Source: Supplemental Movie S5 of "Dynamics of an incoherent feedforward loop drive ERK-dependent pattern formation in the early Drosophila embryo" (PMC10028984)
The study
The authors use blue light to switch on Ras/ERK signalling (OptoSOS) in chosen parts of living, syncytial-to-cellularizing Drosophila embryos and film transcription of ERK-responsive genes, including brachyenteron (byn), with MS2/MCP reporters.

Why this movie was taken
High-intensity blue light was applied from nuclear cycle 10 to one half of the ventral surface, away from the poles, of an otherwise wild-type OptoSOS/MCP-mCherry embryo carrying endogenously tagged byn-MS2. Top: raw fluorescence; bright nuclear foci are sites of byn transcription, and OptoSOS (tagRFP) appears in the same channel. Bottom: segmented nuclei; orange marks nuclei with a detected byn burst in that frame, dark blue the other segmented nuclei. The blue bar marks the illuminated side (right) and the dashed line the illumination boundary; the left side is not illuminated. Images every 30 s; timer (mm:ss) counts from the start of nuclear cycle 14, 00:00 to 31:30. Scale bar 10 µm.

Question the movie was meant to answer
When and where is byn transcribed on each side of a sharp light boundary during nuclear cycle 14?

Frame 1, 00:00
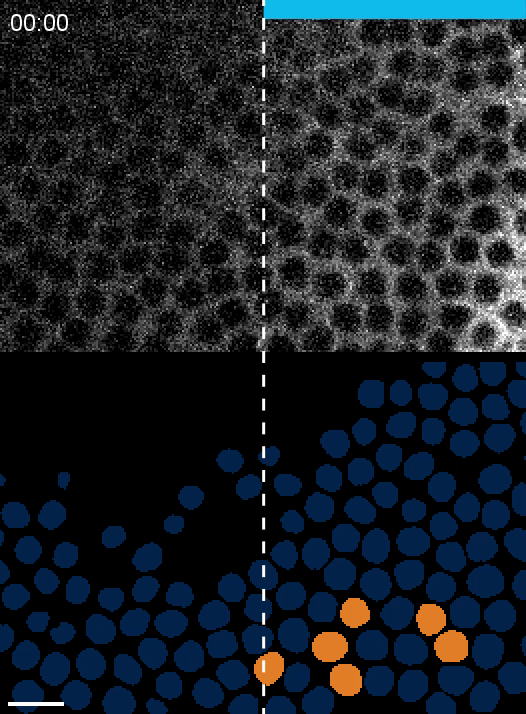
This is the ventral surface of a syncytial embryo entering nuclear cycle 14: nuclei sit in a shared cortical cytoplasm, and membranes will soon grow between them to make cells. Normally, Torso receptors activate Ras and ERK only at the poles. ERK then relieves repression by Capicua, allowing tailless and huckebein expression, and Tailless promotes byn in the future hindgut near the posterior end. Here light recruits OptoSOS to the membrane, where its SOS domain activates Ras in a region that normally has little terminal signalling. MCP-mCherry binds the MS2 loops of nascent byn RNA, so transcription should appear as a nuclear spot. The sharp light edge tests whether byn follows local ERK activity or spreads, since proteins can diffuse through a syncytium.

The nuclei are dark discs in fluorescent cytoplasm, with no convincing transcription spots. The stronger signal around illuminated nuclei fits OptoSOS recruitment, although embryo curvature or focus could contribute. Six nuclei are scored as bursting, five on the lit side and one on the boundary. Without clear foci, and so soon after mitosis, these are probably detection noise, so sustained byn transcription is not yet established. Many dim unlit nuclei are unsegmented, so silence there is only partly measured.

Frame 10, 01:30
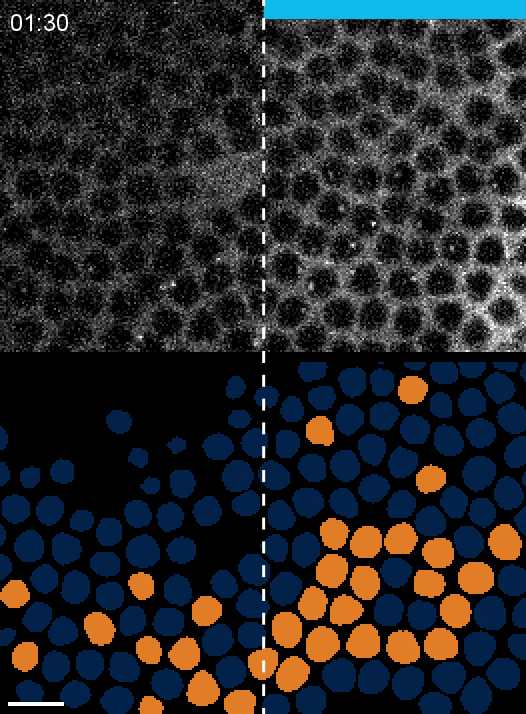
Nuclei on both sides of the light edge are starting byn transcription within the first 90 seconds of cycle 14. Scored nuclei rise from 6 to about 32: roughly 21 lit, 10 unlit and one on the boundary. Small MCP foci are now visible in some nuclei of both halves, so polymerases are probably reloading byn soon after mitosis. Four of the first six scored nuclei remain active, so my noise explanation was too strong.

The lit side leads, as expected if illumination since cycle 10 has already built up Tailless. The unlit foci show that this early activity does not stop at the light edge. This study's dark embryos fire no byn in this ventral region, so a permissive window without OptoSOS input is unlikely. More probably, Tailless or active ERK spread through shared cytoplasm, or light scattered past the edge. Whether unlit transcription lasts will show how durable that input is. Active nuclei cluster in one band crossing the boundary, which could reflect position in the embryo or simply better focus there.

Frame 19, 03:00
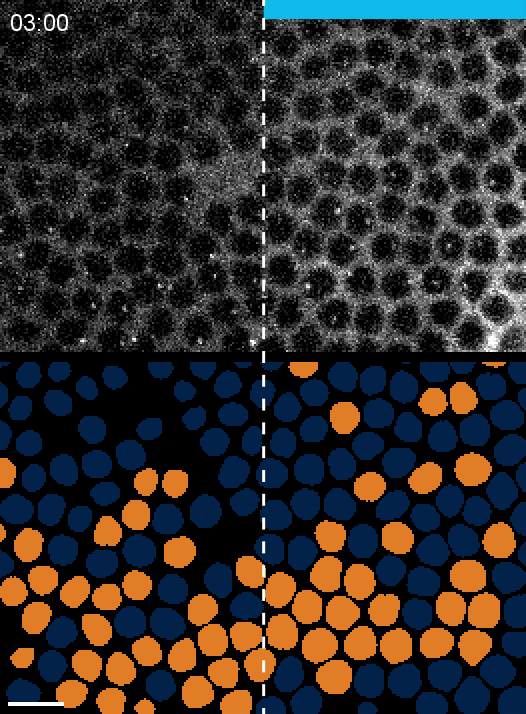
Unlit nuclei are joining byn transcription faster than lit ones and have erased the lit side's lead. Scored unlit nuclei roughly triple, from 10 to about 30, while lit nuclei rise more modestly, from 21 to about 27. Better segmentation explains little of this, because many recruits are nuclei already outlined at 01:30, and distinct MCP foci now mark the unlit half. On the lit side, a core of nuclei stays active throughout, while others flicker around the detection limit.

The unlit nuclei do not switch on in a wave from the light edge: those about 40 µm away fire as early as many close to it. That weakens fresh spread of an activator during these 90 seconds, but Tailless or active ERK could have spread over earlier cycles, or scattered light could have acted there. Firing without any OptoSOS input is unlikely, since dark embryos in this study are silent here. The active band still crosses the boundary, although scattered lit nuclei outside it now fire, so position or focus probably still shapes detection.

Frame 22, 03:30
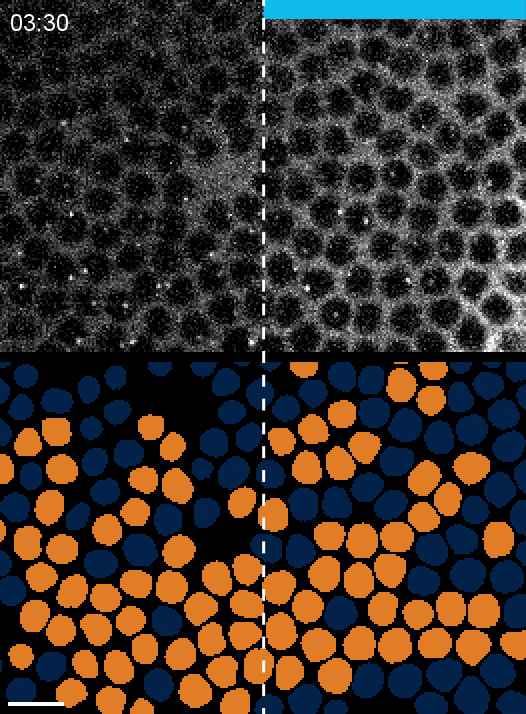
Byn transcription is still being recruited on both sides of the light edge, now at similar rates: scored nuclei rise in 30 seconds from about 30 to 42 unlit and from 27 to 37 lit. Most new nuclei lie beyond the original active band, which is widening parallel to the light edge. In the unlit half, recruits about 40 µm from the edge have fired while many nearer neighbours remain silent, again arguing against a fresh wave of activator from the illuminated side.

The widening makes a fixed focal band a less complete explanation. Nuclei may be crossing the detection threshold at different times as polymerases load onto byn, driven by activator already present from earlier cycles.

Several distinct MCP foci support the unlit activity. A newly scored lit cluster near the boundary lacks equally clear foci, so it is provisional. About five lit nuclei drop out but only about one unlit nucleus does; one interval cannot separate burst gaps from missed weak spots in the brighter OptoSOS background.

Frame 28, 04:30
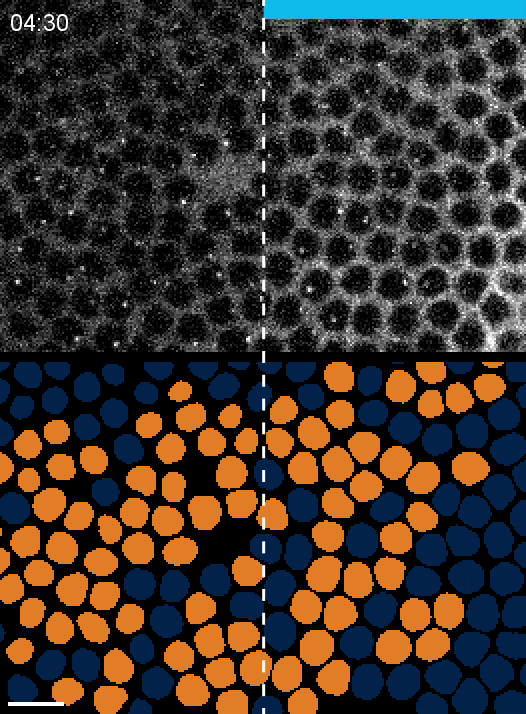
Byn transcription has stopped growing on the lit side but is still recruiting nuclei on the unlit side. Scored lit nuclei hold near 36 because about ten start as roughly as many stop, while unlit nuclei rise from 42 to about 50 despite some losses. Some of this gain comes from newly segmented nuclei.

Losses fall mostly in the early band: a silent patch now crosses the light edge, and nuclei deep in the lit half drop out. Recruits appear mainly on one flank of the band, on both sides of the edge. Nuclei that started first may be entering gaps between polymerase bursts, although weak foci or slight focal change could mimic this.

Several unlit recruits adjoin the edge, but they join after many distant nuclei, so a fresh wave from the light still fits poorly. Few show distinct MCP foci. Unlit nuclei now drop out too, especially in the last 30 seconds, so the earlier near-absence of unlit dropout did not last.

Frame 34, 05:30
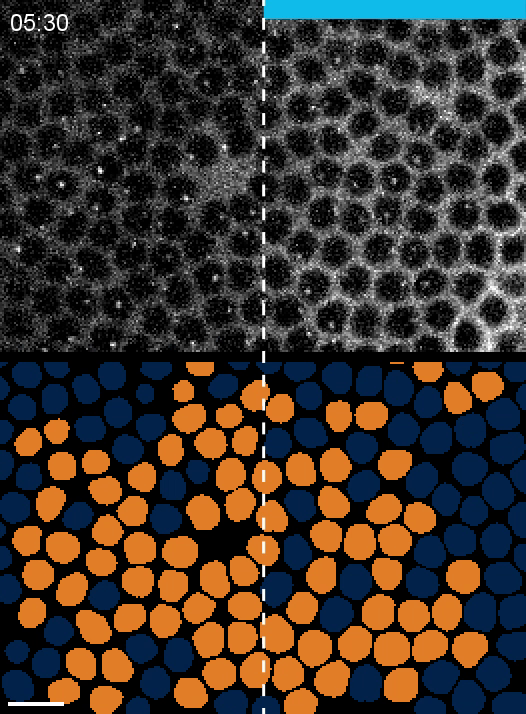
Byn transcription has stopped expanding on the unlit side too, and both halves are now exchanging active nuclei around a plateau. Scored unlit nuclei go from about 50 to 46 after a slight rise at 05:00, and lit nuclei from about 35 to 32. These net changes are within frame-to-frame flicker.

The silent patch crossing the light edge largely refills. Its unlit nuclei fire within 30 seconds and stay on, followed by some boundary nuclei, while other early-band nuclei on both sides fall silent. This supports the earlier idea of gaps between polymerase bursts rather than shutdown, though weak spots could still be missed. Distinct MCP foci in several scored unlit nuclei suggest some loci carry many polymerases.

Most nuclei farthest into the lit half remain silent despite the strongest OptoSOS signal. That background or surface curvature may hide foci. Alternatively, strong ERK could induce a byn repressor such as Huckebein, but nothing here tests that.

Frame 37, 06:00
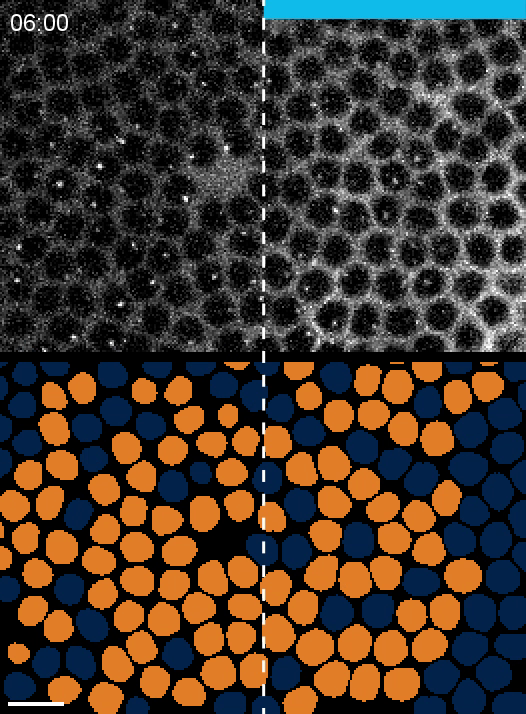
Byn transcription is being recruited again on both sides of the light edge, so my plateau at 05:30 was premature. Scored nuclei rise in 30 seconds from about 32 to 40 lit and from about 46 to 53 unlit. That is only slightly above the earlier maxima, but the lit recruits include a cluster of neighbours on one flank of the active band, the flank where unlit nuclei also join. Most were segmented but silent at 05:30, so the gain is not just better outlining.

Recruitment along a shared flank suggests a positional or focal influence common to both halves rather than spread outward from the light. Several unlit nuclei keep bright MCP foci across both frames, which supports sustained polymerase loading there, but many new lit nuclei lack clear foci and remain provisional.

Several boundary nuclei fall silent while adjacent ones start, as expected for asynchronous bursting or spots near the detection limit. The deepest lit nuclei remain largely silent.

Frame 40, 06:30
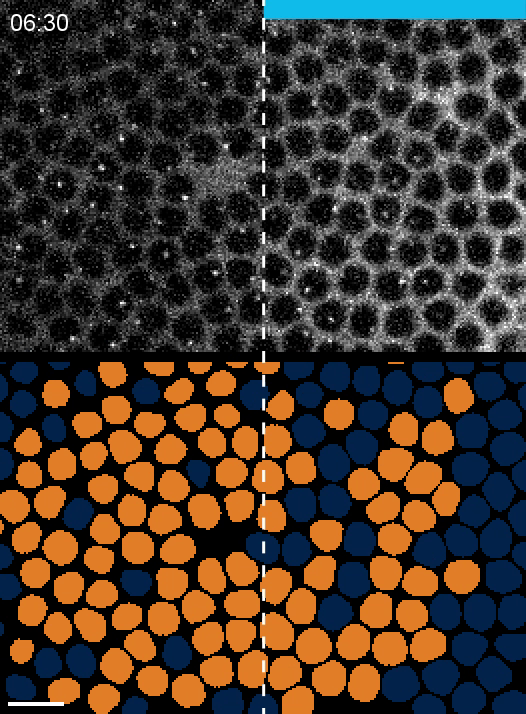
Byn transcription now diverges across the light edge. Scored unlit nuclei rise from about 53 to 60, roughly three-quarters of those segmented, while lit nuclei fall from about 40 to 32, back to their 05:30 level. The lit gain at 06:00 was therefore mostly a 30-second flicker.

Most nuclei in the lit flank cluster that had just joined now score silent, and they never showed clear MCP foci, so many were probably near-threshold detections or very brief bursts. Unlit nuclei on the same flank keep joining, including several segmented but silent at 06:00. This weakens my idea of one positional or focal influence acting equally on both halves.

Persistent bright foci in unlit nuclei suggest sustained polymerase loading there. A silent patch also appears in the lit half beside the boundary, while several nuclei along the edge fire. OptoSOS background could hide weak lit foci; strong ERK inducing a repressor remains an untested alternative.

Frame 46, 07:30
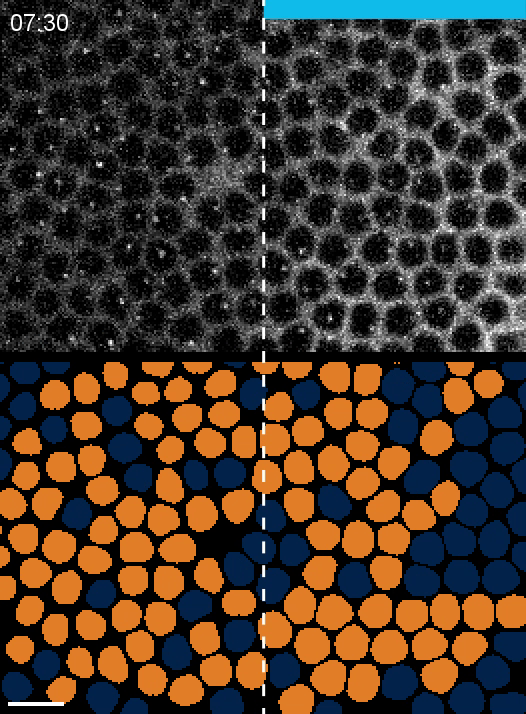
Byn transcription is being recruited again in the lit half, narrowing the gap I described at 06:30. Scored lit nuclei stay near 31 at 07:00, then jump to about 44 by 07:30, while unlit nuclei ease from about 60 to 54, with most of that loss by 07:00. The 06:30 divergence was therefore largely short-term fluctuation.

In the lit half, the silent patch near the boundary partly refills, and several nuclei that stopped by 07:00 score active again, consistent with asynchronous polymerase bursts. A few neighbours deep in the lit half also join. If genuine, they argue against strong ERK uniformly blocking byn there, but many lit recruits lack distinct MCP foci, so some may be threshold detections against OptoSOS background.

Nuclei on both sides of one stretch of the light edge fall silent together, while bright foci persist in several unlit nuclei far from it. Unlit transcription therefore still does not simply decline with distance from the light.

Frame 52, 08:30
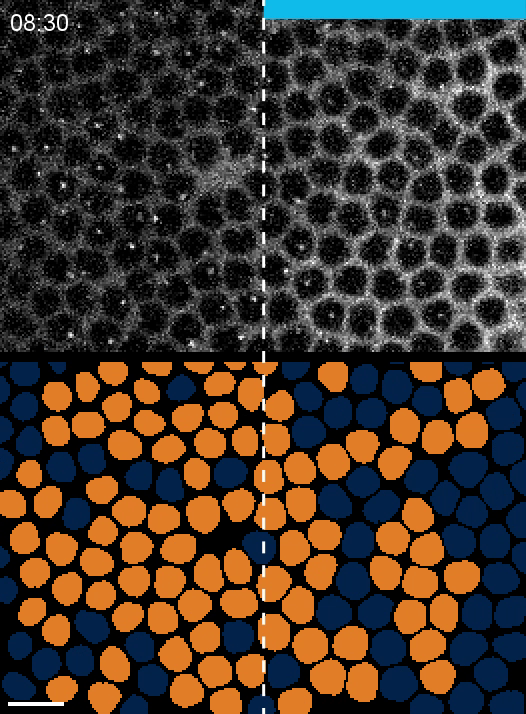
Nuclei on both sides of the light edge show a brief surge in scored byn activity that does not hold. Scored lit nuclei jump from about 44 to roughly 60 at 08:00, reaching deep into the illuminated half, then fall to about 35 by 08:30. Unlit nuclei do the same more mildly, from about 55 to 67 and back to 55, with bright MCP foci still present in several far from the light edge.

So many neighbours gaining and losing nascent RNA together within 30 seconds fits poorly with independent polymerase bursts. The newly scored nuclei have spots no stronger than silent nuclei, in both halves, while bright foci persist mainly in nuclei already firing. The surge therefore probably reflects a frame-wide lowering of the detection threshold, not only OptoSOS background. The deep lit nuclei I cited at 07:30 against uniform ERK-induced repression are therefore weak evidence. A smaller set of lit nuclei does have clear foci and remains scored, so illumination does not abolish byn transcription.

Along the stretch of light edge that had gone quiet, most nuclei on both sides fire again, supporting a burst gap or missed weak spots rather than shutdown.

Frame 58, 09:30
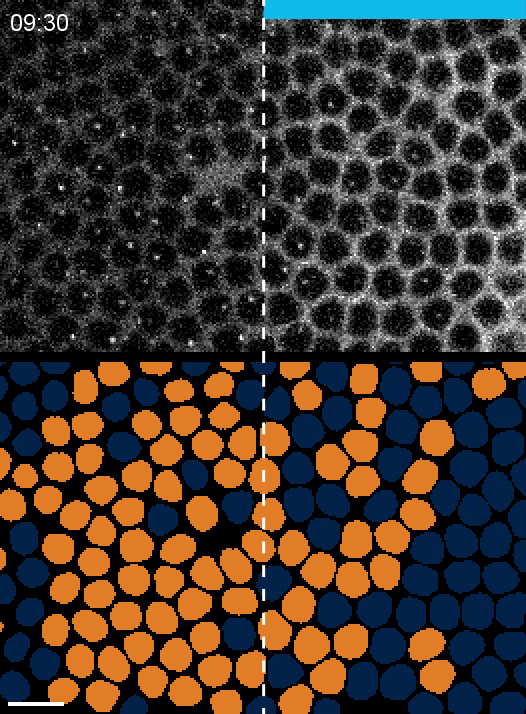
Byn transcription is contracting in the illuminated half while unlit nuclei sustain it. Scored lit nuclei fall in two steps, from about 35 to 31 to 28, the lowest since about 03:00, while unlit nuclei stay in the mid-50s. Roughly two unlit nuclei now fire for every lit one, so calling the 06:30 divergence "largely short-term fluctuation" may have been too dismissive, though the difference still needs to persist.

Several losses are deep in the lit half, where a cluster about 25–35 µm from the edge falls silent in stages. That fits bursts ending without prompt reinitiation, and perhaps a repressor induced by strong ERK, but OptoSOS background could hide weak spots. Lit nuclei nearer the boundary exchange activity, and a few keep clear MCP foci, so byn is not uniformly blocked.

In the unlit half, silent nuclei within one flank of the active field start firing, offsetting losses elsewhere. Foci persist far from the edge, so unlit activity is now hard to explain as a brief post-mitotic pulse.

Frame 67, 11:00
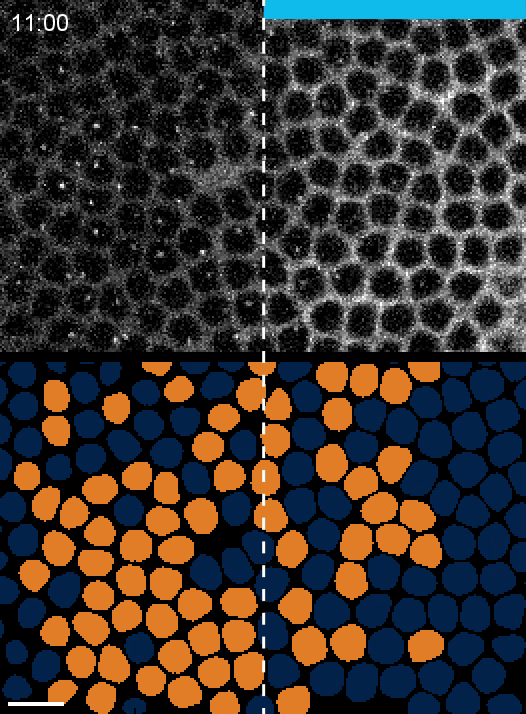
Byn transcription is now contracting in the unlit half too, so the steady maintenance I described at 09:30 has begun to weaken. Scored unlit nuclei fall from the mid-50s to about 44, mainly between 10:30 and 11:00. Losses concentrate on one flank, where nuclei remain segmented but go silent in stages, and two neighbours near the light edge drop out together. Elsewhere, an unlit core stays active, with bright MCP foci persisting far from the edge. Polymerase loading therefore seems to be failing regionally, perhaps because activator is falling or repression rising, though focal change along that flank could also contribute.

Lit nuclei dip from about 28 to 20 by 10:30, then recover to roughly 23 as a mid-lit cluster fires again. Few show clear foci, so this is weak evidence for renewed bursting. Nuclei more than about 30 µm inside the lit half are silent by 11:00. The roughly twofold unlit excess has persisted, favouring a real difference, but OptoSOS background still prevents attributing it to ERK-induced repression.

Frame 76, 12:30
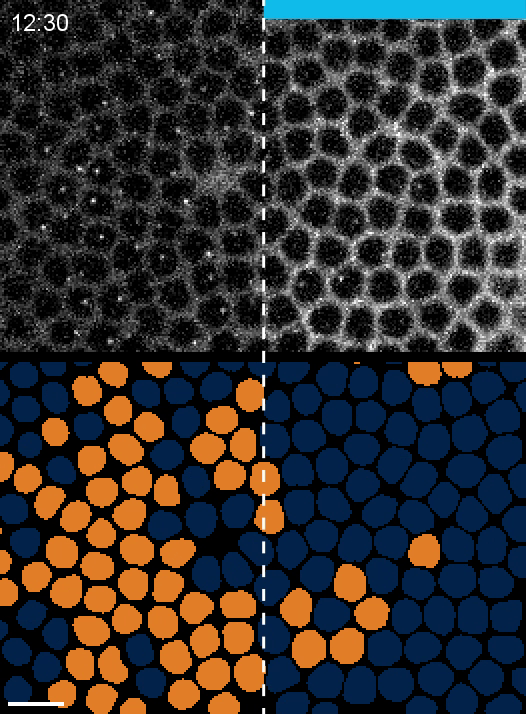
Byn transcription is shutting down across most of the illuminated half while the unlit half recovers. Scored lit nuclei hold near 23 until 11:30, then fall to about 17 and 8. The mid-lit cluster goes first, then its remaining neighbours and the flank group. Already loaded polymerases are probably finishing without replacement, although so abrupt a group loss could include weak detections. OptoSOS background does not obviously brighten, so extra masking is a poor explanation. Two of the remaining lit nuclei, in a small group near the boundary, have clear MCP foci, so some loci still fire.

Unlit nuclei rise from about 44 to 50, partly through new segmentation, but nuclei on the previously failing flank also restart. The unlit weakening I described at 11:00 was therefore largely transient.

Along part of the light edge, unlit nuclei fire beside silent lit ones. This strengthens the case for light-dependent inhibition, perhaps through an ERK-induced repressor such as Huckebein, which is not visible here. Whether lit nuclei restart will test this.

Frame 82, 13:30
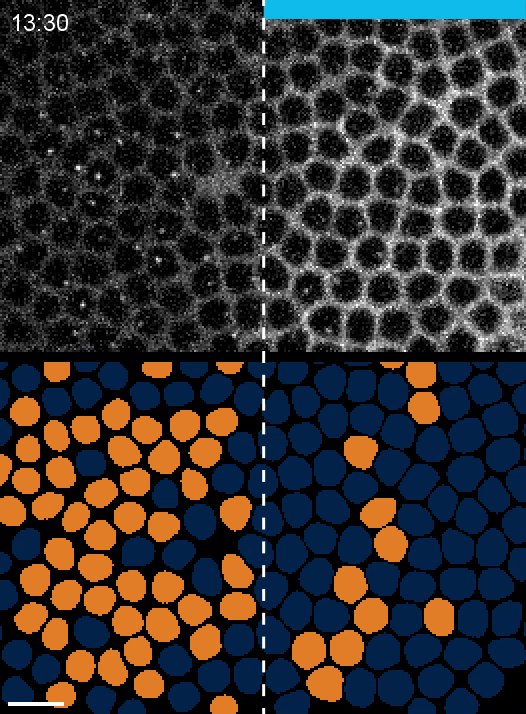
Lit nuclei are restarting byn transcription, but only sparsely, while the unlit half sustains it. Scored lit nuclei rise from 8 to about 11 by 13:00 and hold near 12, so the shutdown I described at 12:30 left some loci able to fire or reach detection. Several recruits, about 15–25 µm inside the light, stay scored across both steps. However, convincing MCP foci remain mainly in the small group near the boundary, and most lit nuclei are silent. That fits reduced burst initiation better than a permanent block in every nucleus.

Unlit nuclei hold near 50 by exchange. Recruits appear far from the light, while two core nuclei go silent by 13:00 and resume by 13:30, as expected for gaps between polymerase bursts.

The two scored boundary nuclei and several unlit neighbours fall silent, mostly by 13:30, although two other edge neighbours start. The on/off contrast at the edge is therefore less sharp than at 12:30. A diffusing repressor could blur it, but so could asynchronous bursting.

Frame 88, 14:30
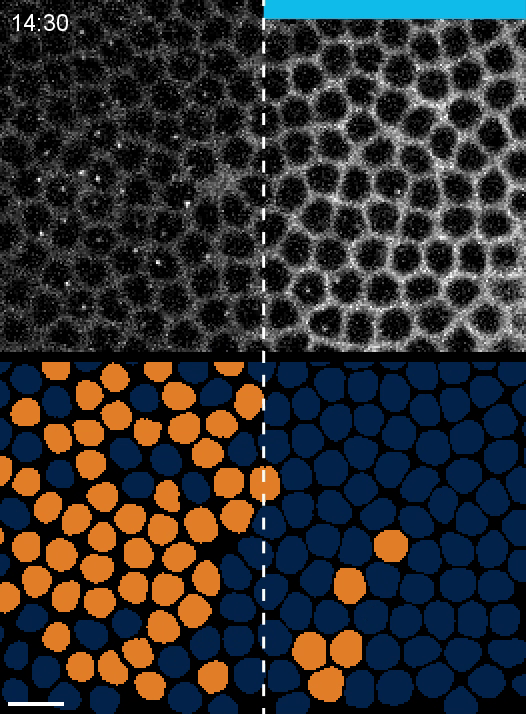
Byn transcription in the lit half is shrinking again, so the sparse restart I described at 13:30 mostly did not last. Scored lit nuclei fall from about 12 to 9 and then 5. Several loci score only at 14:00, including two more than 30 µm inside the light, so they were brief bursts or threshold detections. The survivors include the small group near the boundary, where two nuclei keep clear MCP foci, and a nucleus about 23 µm inside that also shows one. Illumination is therefore not blocking every locus, which still fits rare burst initiation better than absolute silencing.

Unlit nuclei dip to the mid-40s, then return to about 48 through exchange. A silent pocket 10–20 µm from the edge refills over both steps, and one recruit carries a bright focus, so this is genuine polymerase loading. Three nearby nuclei stop meanwhile.

Along the edge, some unlit nuclei and one boundary nucleus start, while another stretch is silent on both sides. Local spread of a repressor or ordinary burst gaps could explain that.

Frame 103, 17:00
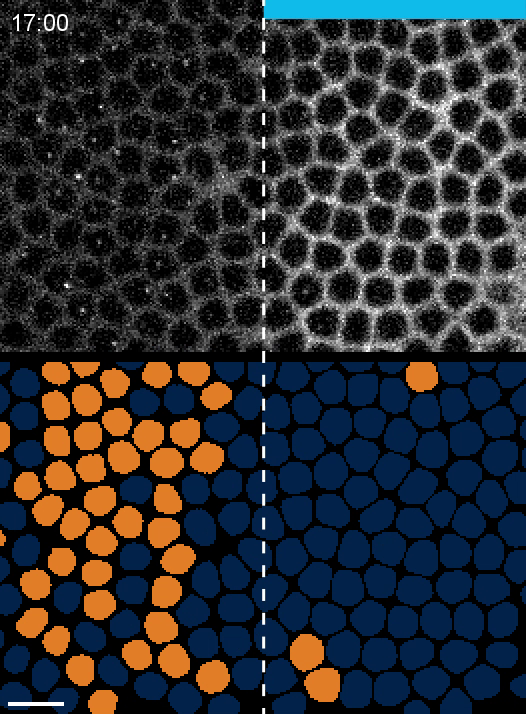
Byn transcription is receding from the light edge on the unlit side, leaving an active band roughly 10–40 µm away. Scored unlit nuclei fall from about 48 to the low 40s by 15:30, then stay near there by exchange. Edge nuclei flicker until 16:30, but by 17:00 none within about 8 µm scores, and many of those farthest from the light are silent too. Within the band, a silent pocket refills by 17:00 and bright MCP foci persist, so loss is regional.

OptoSOS masking cannot readily explain silence outside the light. Scattered light or diffusing ERK products, perhaps including a repressor, might reach the edge strip, while activator may be too low farther out. At the normal posterior, too, byn needs Tailless but is excluded where Huckebein is high. The empty strip is only one frame old, so burst gaps remain possible.

Lit nuclei rise briefly to about 8, including a short-lived trio, then fall to 2–3. The pair near the boundary persists, one with a faint focus, so initiation remains rare there.

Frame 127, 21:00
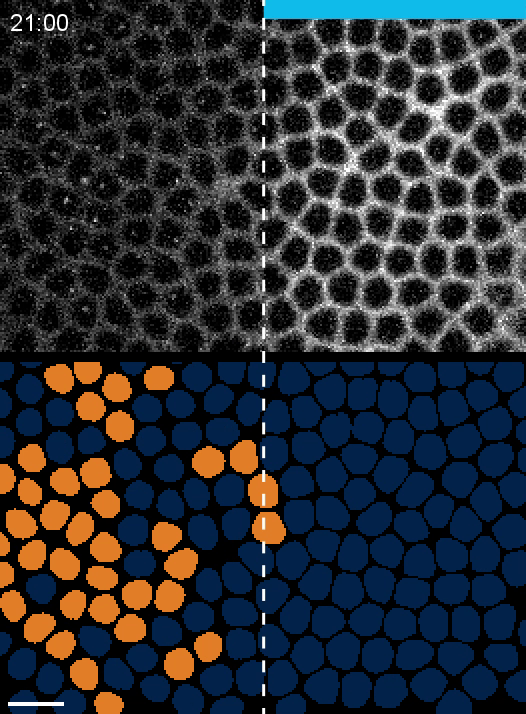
Byn transcription has reached complete scored silence inside the lit half, while the unlit half keeps a smaller, shifting population of active nuclei. Lit nuclei flicker at about two to five until 20:00, then none scores at 20:30 or 21:00, apart from two straddling the boundary. The longest-lasting locus near the boundary, which showed an MCP focus at 17:00, is scored through 20:00 and then lost, so its last polymerases have probably run off without replacement. Two silent time points cannot exclude another rare burst.

Unlit nuclei decline from about 42 to 37. Between 20:30 and 21:00, a group on one flank, mostly 10–35 µm from the light, falls silent together, while several previously silent nuclei more than 40 µm away start firing. Repression may be extending there, or activator changing regionally, though a focal change could contribute.

The empty edge strip I described at 17:00 did not persist: edge and boundary nuclei flicker throughout. They lack clear foci, so a stable repressor zone outside the light remains unproven.

